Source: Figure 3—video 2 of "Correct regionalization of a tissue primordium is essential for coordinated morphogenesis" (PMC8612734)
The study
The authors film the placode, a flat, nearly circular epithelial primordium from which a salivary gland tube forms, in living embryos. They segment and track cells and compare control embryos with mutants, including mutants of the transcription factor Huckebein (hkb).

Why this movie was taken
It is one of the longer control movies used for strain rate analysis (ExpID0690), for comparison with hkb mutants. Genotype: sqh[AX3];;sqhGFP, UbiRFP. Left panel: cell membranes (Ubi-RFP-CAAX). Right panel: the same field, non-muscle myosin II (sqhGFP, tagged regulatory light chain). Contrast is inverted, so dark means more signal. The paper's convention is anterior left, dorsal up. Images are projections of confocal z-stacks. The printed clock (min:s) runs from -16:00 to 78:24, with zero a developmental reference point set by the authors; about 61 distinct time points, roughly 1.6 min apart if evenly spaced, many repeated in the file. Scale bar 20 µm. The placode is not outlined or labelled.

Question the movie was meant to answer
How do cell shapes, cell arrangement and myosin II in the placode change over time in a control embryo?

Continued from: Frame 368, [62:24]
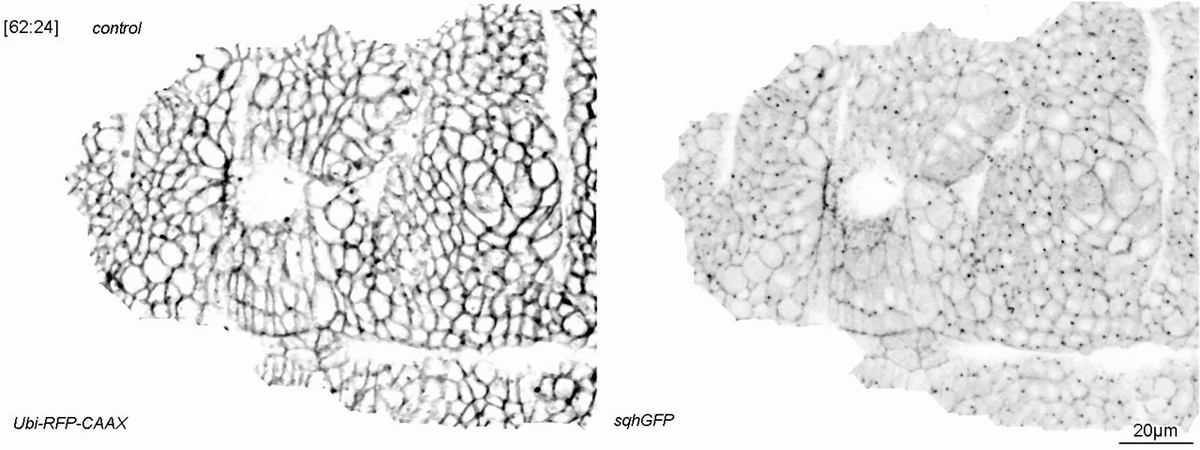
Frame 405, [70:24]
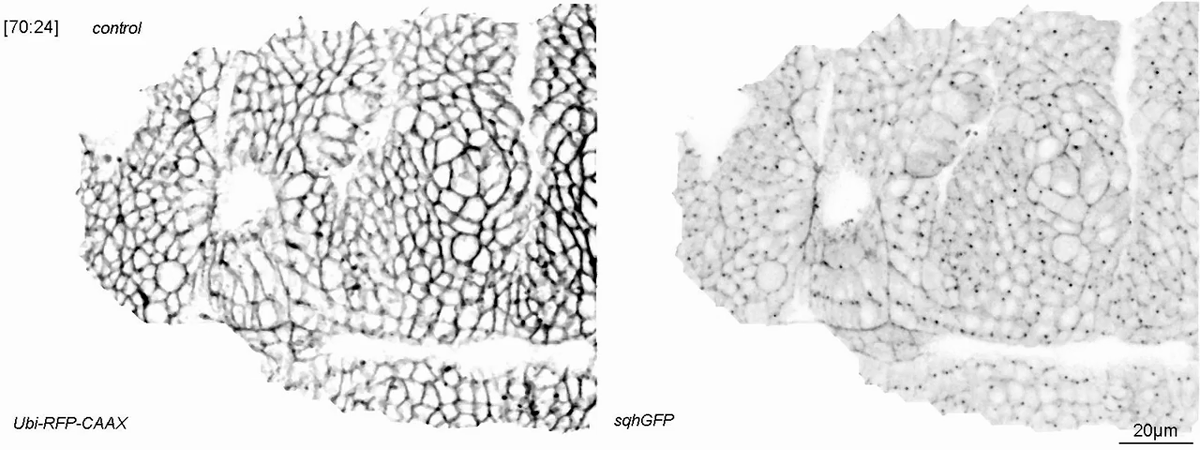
The placode is now drawing in the last of its myosin-rich ventral cells, while the pit's mouth shrinks by about a fifth and the whole tissue drifts anteriorly. The myosin-rich domain at the ventral rim falls from about 340 to 190 µm² of surface, and the inner myosin arc closes to about 10 µm from the rim by 70:24. Uptake is therefore seen as the loss of this domain, not as widening.

Ventral to the arc, parallel files of long, low-myosin cells remain between it and the midline, probably duct precursors; they become more oblique by 70:24, with blurred membranes near the pit. The posterior myosin line is straighter and clearer, and the field between it and the anterior line narrows from about 23 to 20 µm, which fits continued convergence, but I cannot follow neighbour exchanges. The distance from rim to midline shortens by about a tenth.

The anterior cable beside the rim stays dense in myosin II and membrane to 68:48 and looks thinner at 70:24, which may be relaxation or a change in projection depth.

In the next segment, a cell ventral to the oval clusters is large and round from 67:12; without cleavage, mitosis is only possible.

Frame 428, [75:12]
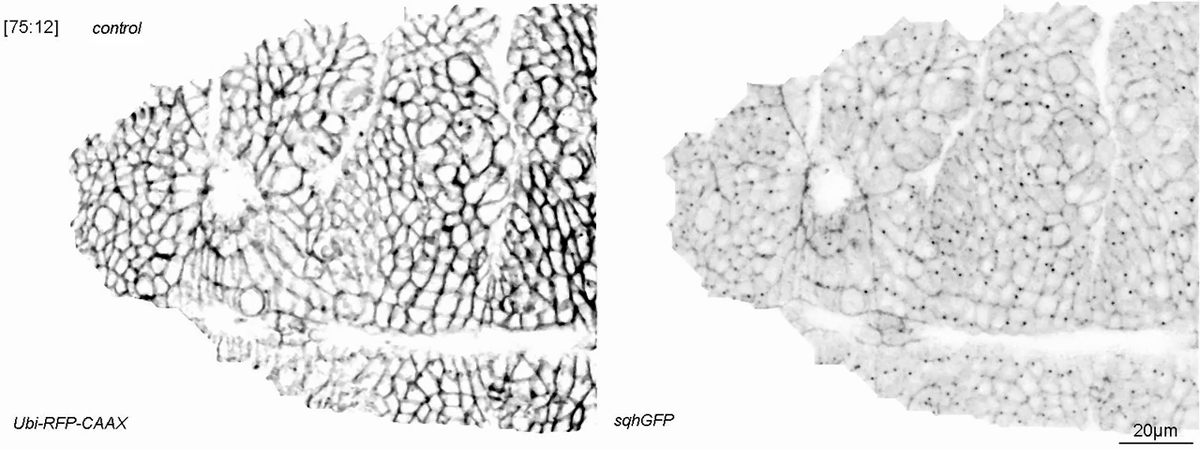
The pit's mouth is narrowing while the last ventral cells crowd its edge. From 70:24 to 75:12 the opening loses over a fifth of its area, mainly as its posterior and ventral rims close in. Small apices with patchy myosin II lie at the ventral rim, now bounded ventrally by the inner myosin arc, which is continuous and scalloped at 72:00 and lies about 9 µm from the rim by 75:12. This fits continued constriction and inward pull on a small remaining myosin-rich group. Beyond the arc, ventral and posterior-ventral cells fan toward the pit. The posterior myosin line also slants closer to the anterior one near the pit, as convergence would predict, although neighbour exchanges remain unresolved and surface tilt could contribute.

The anterior cable is again a clear myosin line beside the rim, so its fading at 70:24 was probably projection depth rather than relaxation.

In the next segment, two smaller cells flank the large round cell's former position at 72:00, making mitosis more likely, though no myosin ring is visible. The oval clusters lose crisp outlines, perhaps by sinking, while the furrow behind them extends ventrally. Another cell, between the arc and the midline, has been round since about 70:24; its identity is uncertain.

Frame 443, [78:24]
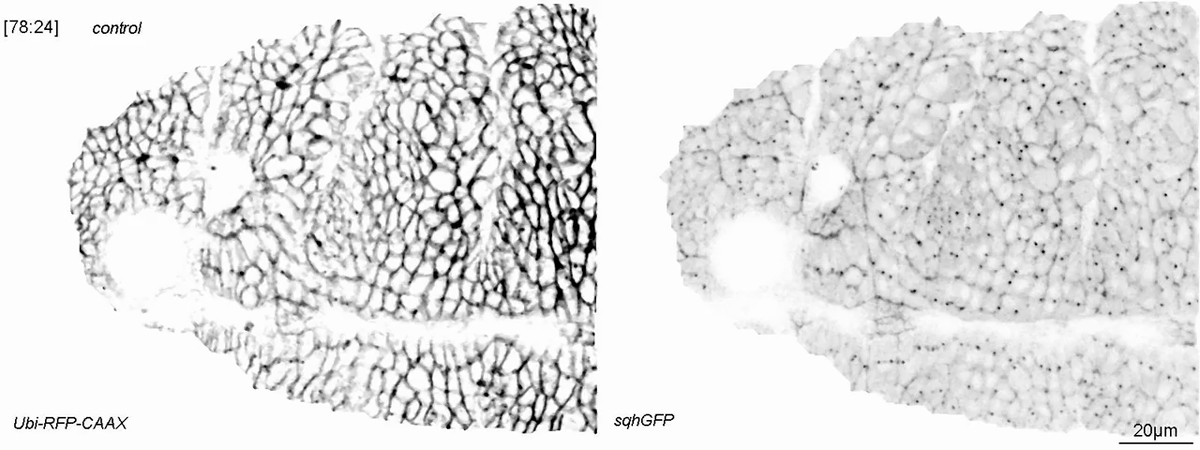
The pit has taken in nearly all of the myosin-rich placode when the movie ends. By 78:24 the small apices at its ventral rim form a compact cluster of only about 125 µm², bounded by the inner arc, now a dense line of membrane and myosin II about 6 µm from the rim. Longer, low-myosin cells between it and the midline still point toward the pit but remain at the surface. This fits continued constriction of the last secretory cells with duct precursors waiting behind them, although folding at the rim could also stack these signals and no fate marker is present. The mouth lengthens dorsally at 76:48 and shortens again by 78:24, so that change is probably projection depth rather than uptake. The posterior myosin line stays clear almost to the midline, with no obvious further narrowing of the field.

The round cell near the midline is replaced at 78:24 by two smaller, touching cells, making division likely. It lies between the inner arc and the midline and anterior to the posterior line, so it may be a duct precursor. The large low-myosin cell at the posterior rim becomes bilobed, probably dividing too.

The new anterior gap, abrupt and without a myosin rim, is probably missing projection.

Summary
The salivary gland placode turns a flat epithelial sheet into a tube. Its cells shrink their apices in a restricted corner and then pass inward, in sequence, through one pit, while the whole field narrows around it.

From -16:00 the sheet is flat with low myosin II. A myosin arc along the posterior boundary, patchy at first, is continuous by -14:24. By 00:00 the dorsal-posterior apices have shrunk from about 13 to 8 µm², with denser myosin, while ventral apices have widened to about 17 µm². A pale patch just inside the posterior boundary (04:48 to 12:48) is probably the first inward bending, and by 20:48 it is a clear opening.

The pit then appears to draw on different neighbours in turn: the dorsal strip until about 41:36, the anterior cells until the rim nearly meets the anterior cable at 62:24, and the ventral myosin-rich cells to the end. The distance between anterior and posterior cables stays near 46 µm until 17:36, then falls to about 34 µm at 48:00 and 20 µm at 70:24. An inner myosin contour, visible from about 41:36, closes onto the rim by 78:24. It is probably the border between secretory cells and the duct precursors that stay near the midline. The mouth is largest around 48:00 and smaller afterwards. Internalisation is inferred throughout, because the cells below the surface are not shown.

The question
The movie answers partly. Cell shape is clearest: similar small apices (-16:00) become a graded field, with tiny apices beside the pit and wider ones ventrally (12:48), then elongated radial files (33:36, 62:24). Myosin II also changes clearly, from junctional signal to a meshwork over constricting apices and straight boundary lines (12:48), then a band at the anterior and ventral rim (48:00), a dense anterior line where two contours meet (62:24) and a ventral rim cluster bounded by the inner contour (78:24). Medial and junctional myosin cannot be separated reliably. Cell arrangement is partly answered: the field narrows to less than half its width and cells lengthen toward the pit, as convergence predicts, and I could follow one probable neighbour exchange around 11:12. How much of the narrowing is intercalation, cell elongation or loss of cells into the pit needs full tracking, and comparison with hkb needs the mutant movies.

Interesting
1. The posterior boundary closes on a nearly steady anterior cable (41:36 to 52:48), and large, low-myosin cells come to border the posterior rim. The anterior boundary may act as a mechanical anchor. I am fairly sure of the narrowing, not of the cause. Laser cuts of the anterior and posterior cable, followed by recoil and pit tracking, would test this.

2. The inner myosin contour shrinks toward the pit while cells between it and the midline lengthen from about 7 to 16 µm (41:36 to 62:24). It may act as a purse string that separates secretory from duct cells. The closure is clear; identity and force are guesses. A secretory marker such as Fork head with myosin, and cuts of this line, would test it.

3. Not all cells here have stopped dividing. Round cells at the placode's anterior margin divide at -11:12 and 01:36, and one near the midline, perhaps a duct precursor, probably divides at 78:24. Their lineage is uncertain. A histone marker with duct and secretory fate reporters would resolve it.

